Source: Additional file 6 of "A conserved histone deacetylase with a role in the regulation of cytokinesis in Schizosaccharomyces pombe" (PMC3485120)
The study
The authors take Hos2p, the fission yeast protein most similar to human HDAC3, and ask whether it matters for cytokinesis. They compare wild-type cells with cells lacking the hos2 gene (hos2∆), with and without a low dose of Latrunculin A (LatA), an actin-depolymerising drug used to mildly stress the division machinery.

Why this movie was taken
It is the solvent control for the mutant. Live hos2∆ cells are perfused with liquid YES medium containing DMSO and no LatA in a microfluidic chamber. Companion movies show wild type in DMSO and both strains in 0.5 µM LatA. All cells express Rlc1-GFP (green), a marker of the actomyosin ring. Single panel, spinning-disk confocal, 100x objective. The paper gives one image every 30 s; 70 frames at that rate would be about 35 min, but no clock is printed. No scale bar is given.

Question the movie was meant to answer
How does the Rlc1-GFP signal behave over time in hos2∆ cells without the drug, and on what time scale?

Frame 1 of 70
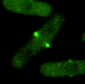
The cell in the centre has already built its actomyosin ring and is holding it at the division site, apparently before constriction. Rlc1, the regulatory light chain of myosin II, marks it as two bright spots on opposite sides of mid-cell. They are most likely the two places where a thin optical section cuts one hoop lying under the plasma membrane, and they still span the full cell width.

In fission yeast generally, myosin II first gathers in cortical nodes around the nucleus as the cell enters mitosis. Formin-made actin filaments let myosin pull the nodes together into a ring over roughly ten minutes. The ring then matures and constricts over some tens of minutes while septum wall is laid down behind it, wall growth supplying much of the inward force against turgor.

Here the cells lack Hos2, a histone deacetylase that could affect the ring only indirectly, probably through gene expression or by deacetylating other proteins. With DMSO alone, the movie asks whether the mutant ring holds together and closes when actin is not challenged.

The upper neighbour has only diffuse cytoplasmic Rlc1, as expected in interphase. The lower one carries faint cortical spots on both flanks, possibly nodes of an early division site.

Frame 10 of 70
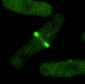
The central cell's ring stays intact and is perhaps just starting to constrict. Over about 4.5 min (if frames are 30 s apart), its two Rlc1 spots come slightly closer, mostly because one spreads inward. Inward pull by myosin, with septum growth behind it, would do this, and a change of less than a tenth of the diameter fits slow early closure. A small tilt or focus change could look similar, so onset is not yet certain.

A faint Rlc1 band now links the spots. It comes and goes before becoming clearest at the end, so it is more likely the near or far arc of the hoop entering the optical section than new myosin crossing the cell interior. Neither spot breaks up or slides away from the division plane, so the ring holds without Hos2 over this interval.

The lower neighbour keeps a faint cortical patch beside its dark, probably nuclear, region. That position suits nodes, but no ring condenses.

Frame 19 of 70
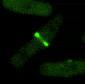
The central cell's ring is now clearly constricting, which settles the doubt about onset. Its two Rlc1 spots have drawn together by about a seventh of their separation over roughly 4.5 min (at 30 s per frame), faster than before. Both spots move inward by similar amounts in the same plane, so a focus change alone is an unlikely explanation. If this pace held, closure would take about half an hour from here, within the range usual for fission yeast. Septum wall is probably growing in behind the ring, but this marker cannot show it.

The Rlc1 band between the spots is stronger by the end. As a hoop shrinks, its near and far arcs come closer to the optical plane, and retained myosin packs into a shorter circumference; either could contribute. The ring stays continuous without Hos2.

The lower neighbour's cortical patch persists and flickers beside the nucleus without forming a ring. This could be nodes still waiting to condense.

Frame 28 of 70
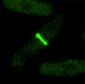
The ring keeps constricting, somewhat faster than before, and stays in one plane. Its span across the cell falls by about a sixth over roughly 4.5 min (at 30 s per frame), about a third faster than in the previous interval, as expected when a ring moves out of a slow start. At this rate closure would need only about another quarter of an hour. In other fission yeast work the ring and the growing septum advance together, but the wall is not labelled here.

The Rlc1 band fills in much faster, becoming a continuous bar within about 2 min while the ring barely narrows. Packing of retained myosin into a slightly shorter circumference would raise density too little to explain this, and the bar brightens although the neighbouring cells are bleaching. More probably an arc of the hoop has come into the optical section; extra recruitment is possible. The bar shows no gap or fraying without Hos2.

The lower neighbour's cortical patch flickers and ends fainter, but that whole cell bleaches by about a fifth, so the fading says little. No ring condenses there.

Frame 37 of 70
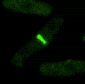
The ring constricts on at a steady pace. It narrows by about the same absolute distance as in the previous interval over roughly 4.5 min (at 30 s per frame), which is now about a fifth of its span, a larger fraction only because the ring is smaller. Both ends move inward by similar amounts. At this pace closure would need about another 10 min. A constant inward speed fits a furrow advancing as fast as septum wall is added behind it, but ring tension could set the pace as well.

Dim cytoplasmic Rlc1 now reaches farther sideways beside the ring than the ring does, so the ring has pulled away from the cell's flanks. Membrane and new septum presumably fill that gap, but neither is labelled.

The Rlc1 bar is shorter, thicker and still unbroken. Retained myosin packing into a smaller hoop would do this, though the signal looks saturated, hiding any gain or loss. The hos2∆ ring holds together as it narrows.

The lower neighbour's patch still flickers without forming a ring.

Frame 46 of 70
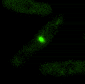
The central cell's ring is now in late constriction, having closed down to a compact Rlc1 spot. Its length across the cell falls by nearly half in about 4.5 min (at 30 s per frame), continuously and without a stall, and the absolute narrowing is about 60% faster than before. The spot is already close to the smallest width this optics can show, so it cannot reveal how much central opening remains.

Both ends move inward, but the end on one flank dims as it retreats, exaggerating the shortening and perhaps the speed-up. A slight tilt out of the section or uneven myosin loss could cause this. The compact core stays very bright, so much myosin is still held in the ring; saturation hides partial loss.

Diffuse Rlc1 in the two daughter halves holds its level while the bleaching neighbours dim by about a fifth, so relative to them it rises. Some myosin has probably begun to leave the ring. In other fission yeast work, ring proteins start shedding once the ring is more than half constricted (PMC11433389). A faint Rlc1 fleck also appears near the upper daughter's old tip in the last 1.5 min and shifts position between frames.

The lower neighbour has dimmed with bleaching and still has no ring, so nodes about to condense look unlikely.

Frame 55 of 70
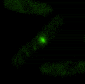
The central cell's ring has reached, or nearly reached, the end of closure, and its compact remnant is now losing Rlc1. The spot first rounds up over about 2.5 min (at 30 s per frame), then shrinks little but dims clearly from its saturated brightness. From the first hint of narrowing, constriction has taken roughly 20 min without Hos2.

A softer Rlc1 halo now surrounds the core. In other fission yeast work, myosin II sheds from the ring near the end of constriction, as fragments along the new septum that then disperse (PMC11433389), so the halo probably marks this release. A focus shift could also dim and blur the spot. Bleaching contributes but is too small to explain the change: the neighbours lose only about an eighth of their brightness while the core loses nearly a third, and saturation hides part of that loss.

The daughters' cytoplasm does not brighten further against the neighbours here, perhaps because released myosin is diluted through both. A short Rlc1 streak lies along the upper daughter's flank beside the ring, is farther toward the tip one frame later, and is then lost. Other cortical flecks also come and go, and no stable structure forms in either daughter. Membrane sealing cannot be judged from this marker.

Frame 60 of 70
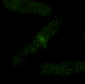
The central cell is now dismantling what is left of its contractile ring, and its myosin is returning to the daughters' cytoplasm. Rlc1 briefly sharpens into a short bar across the division plane, then falls over about 2 min (at 30 s per frame) to well under half its brightness, without recovering. The sharpening suggests focus explained part of the earlier blur. The neighbours bleach by about a fifth in this interval, far less than the remnant loses, so most of the fall is real loss from the closed ring. Because the ring signal had been near saturation, loss may have begun earlier than it appears.

The daughters' diffuse Rlc1 holds its level in both cells while the neighbours fade, so that by the end they are about as bright as the upper neighbour, having earlier been clearly dimmer. Released myosin refilling the cytoplasm would do this.

The remaining Rlc1 is a soft patch with a faint extension along the division plane toward one flank, present in the last two frames. In other fission yeast work, myosin II shed from the ring lines the new septum before it disperses (PMC11433389), which could explain this pattern.

Disassembly thus follows closure promptly without Hos2, and the remnant does not break into fragments. Septum completion and daughter separation remain unseen.

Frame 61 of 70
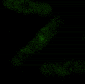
The closed ring's remnant continues to lose Rlc1. Within one frame (about 30 s), its core fades further, from a short soft bar to a small patch about two to three times as bright as the surrounding cytoplasm. The neighbours' diffuse Rlc1 dims by only a few per cent, so bleaching is unlikely to explain the drop, and the step continues the earlier fall. Myosin is probably still leaving the division site, although a small focus shift could contribute to a change this brief.

The faint extension toward one flank is gone. Myosin shed along the new division membrane could have dispersed within this frame, or the faint signal could simply have dropped out of the section. The patch itself stays at the division site and does not split into two, so nothing here shows myosin being shared between the daughters as a discrete structure.

Cytoplasmic Rlc1 looks slightly more even around the division site, as dispersal would predict, but this is within the noise. The flecks farther along the daughters also shift too much between frames to count as new structures.

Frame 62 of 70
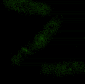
The division site still holds a small pool of Rlc1, and this step adds little to the earlier fall. Over one frame (about 30 s), the core becomes slightly smaller and dimmer, but against the dimming cytoplasm and neighbours it keeps nearly the same contrast, still more than twice the cytoplasm. Most of the closed ring's myosin has gone and a residue remains. The diffuse signal around it now leans toward the lower daughter. Dispersal could do that, but the daughters' outlines also change this frame, so a small focus shift or low-signal flicker is as likely.

The lower daughter shows a compact Rlc1 patch near one flank, roughly midway along its length and about as bright as the division-site remnant. A weaker, broader patch lay there one frame earlier, so it may be a real local concentration, perhaps a cortical cluster. It is separate from the ring remnant, with no visible track between them, so nothing shows myosin travelling from one to the other. One sharp frame cannot establish a new structure; it would need to persist.

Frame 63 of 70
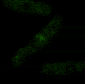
The division site keeps its small pool of Rlc1. Over about 30 s (at 30 s per frame), the patch becomes broader and somewhat brighter at the same place, while the neighbours' diffuse signal hardly changes. Fresh myosin recruitment to a closed ring is unlikely. A small focus shift or low-signal flicker more probably made the previous frame look emptier, and the daughters' outlines change again here, which fits. The patch remains far dimmer than the closed ring was, so the overall loss stands, perhaps with a slow final phase as the last myosin leaves the new division membrane.

A weaker fleck lies beside the patch along the division plane, on the flank opposite the earlier extension. Shed myosin on the septum would sit there, but one frame is not enough to call it a structure.

The compact patch in the lower daughter is gone. A small fleck nearer its tip cannot be linked to it, so neither supports a stable cortical cluster.

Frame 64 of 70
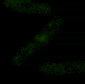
The division site still holds its last pool of Rlc1, now dimmer at its peak and more diffuse. Over about 30 s (at 30 s per frame), the compact core softens into a low patch that covers much of the cell width, roughly along the division plane, though it is no wider than one frame earlier. Myosin lingering loosely along the new division membrane, or spreading into nearby cytoplasm, would look like this. The neighbours' diffuse signal changes little, so bleaching explains little of it, but a slight defocus would also lower and soften the patch, and one frame cannot separate these.

The weak fleck beside the patch persists on the same flank as a blurred shoulder. Two successive frames at one place along the division plane make residual myosin on the membrane more plausible, though still unproven.

The fleck near the lower daughter's tip fades, and other specks there rearrange, so neither daughter shows a stable new myosin structure.

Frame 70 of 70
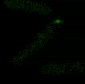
The daughters have lost nearly all of the closed ring's Rlc1, while the upper daughter gathers a new concentration at its old tip, the end opposite the division site. Over about 3 min (at 30 s per frame), the division-site patch sinks almost to cytoplasmic level, leaving only weak, changing flecks, as if the last myosin on the new membrane were dispersing.

The tip signal appears faintly within the first minute, then brightens and compacts until it is by far the brightest spot, while the neighbours go on fading. That growth sets it apart from a fainter, briefer fleck near the same tip during late constriction, and from a brief brightening at the lower daughter's tip.

Released myosin could be re-clustering at the old end, where actin and growth generally return after fission yeast division, but no path links the two sites. A pre-existing spot drifting into focus is also possible, as the cell looks narrower. The movie ends before its fate is clear. It is not obviously a consequence of losing Hos2: in the companion wild-type DMSO movie, cortical Rlc1 spots also appear after the ring is gone, and one patch lasts several frames at a daughter's tip. No second ring is visible.

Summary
Fission yeast divides by closing a hoop of actin and myosin II under the membrane while, as known from other work, septum wall grows in behind it. Rlc1 reports the myosin; wall and membrane are unlabelled here. Times assume 30 s per frame. Bleaching is strong, with neighbours losing over four-fifths of their brightness, so brightness is judged against them.

The central hos2∆ cell starts with a finished, full-width ring. Narrowing is barely detectable by 4.5 min and clear by 9 min. By 13.5 min the ring has lost more than a quarter of its starting span, and its Rlc1 forms an unbroken bar, probably helped by an arc entering the optical section. It narrows at a steady rate to 18 min, then faster, leaving a compact spot by 22.5 min and reaching or nearing its end by about 25 min.

Rlc1 then leaves the division site, mostly by 30.5 min, with a weak, fluctuating remnant almost gone by 34.5 min. Meanwhile the daughters' diffuse Rlc1 recovers relative to the neighbours, and an Rlc1 spot grows at the upper daughter's old tip. The neighbours form no ring.

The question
Without LatA, Rlc1 in this hos2∆ cell stays in one coherent ring that constricts over roughly 20 min, then disperses mainly within about 5 min. Frames 1 to 10 show the intact ring and possible onset, 19 to 46 constriction, 55 the closed or nearly closed remnant, and 60 to 70 Rlc1 loss. I saw no fragmentation, sliding or stall, whereas the companion hos2∆ ring in LatA visibly breaks into separate pieces.

The movie answers this clearly for the sequence of events, but only partly for timing. It follows one dividing cell, starts after ring assembly, prints no clock, and saturation and focus blur the end of closure. The companion wild-type cell in DMSO closes its ring at a broadly similar pace if both movies share scale and frame rate, and published wild-type constriction plus disassembly takes about 17 min (PMC10005788). One cell of each cannot establish a difference, and successful septation is not shown.

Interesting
First, myosin returns to the daughters' cytoplasm. The dividing cell's cytoplasm is dimmer than the upper neighbour's at first (ratio about 0.6) and reaches or exceeds its level by frames 56 to 65, with the rise starting around frames 38 to 46. The ring probably holds much of the cell's myosin and releases it as it closes, consistent with shedding in the second half of constriction (PMC11433389). The wild-type cell recovers similarly. I am fairly confident of the rise, less of its size, since depth differs between cells; bleach-corrected whole-cell Rlc1 totals would test it.

Second, myosin concentrates at the upper daughter's old tip after the ring disperses (after frame 64, brightest at frame 70). It could be released myosin re-clustering where growth resumes, or a pre-existing spot entering focus. Wild type also shows tip spots after closure, so it is unlikely to be specific to the mutant. I am confident the spot is there but unsure of its origin. Z-stacks, photoconverted ring Rlc1 and an actin marker would separate these.

Third, the closed ring's remnant seems to linger in this mutant cell, fading from a compact spot to near cytoplasmic level over some 20 frames (about 46 to 66), against about 6 in the wild-type cell. Disassembly could be slower without Hos2, or focus and cell-to-cell variation could explain it. My confidence is low; timing loss in 3D across many cells would decide.

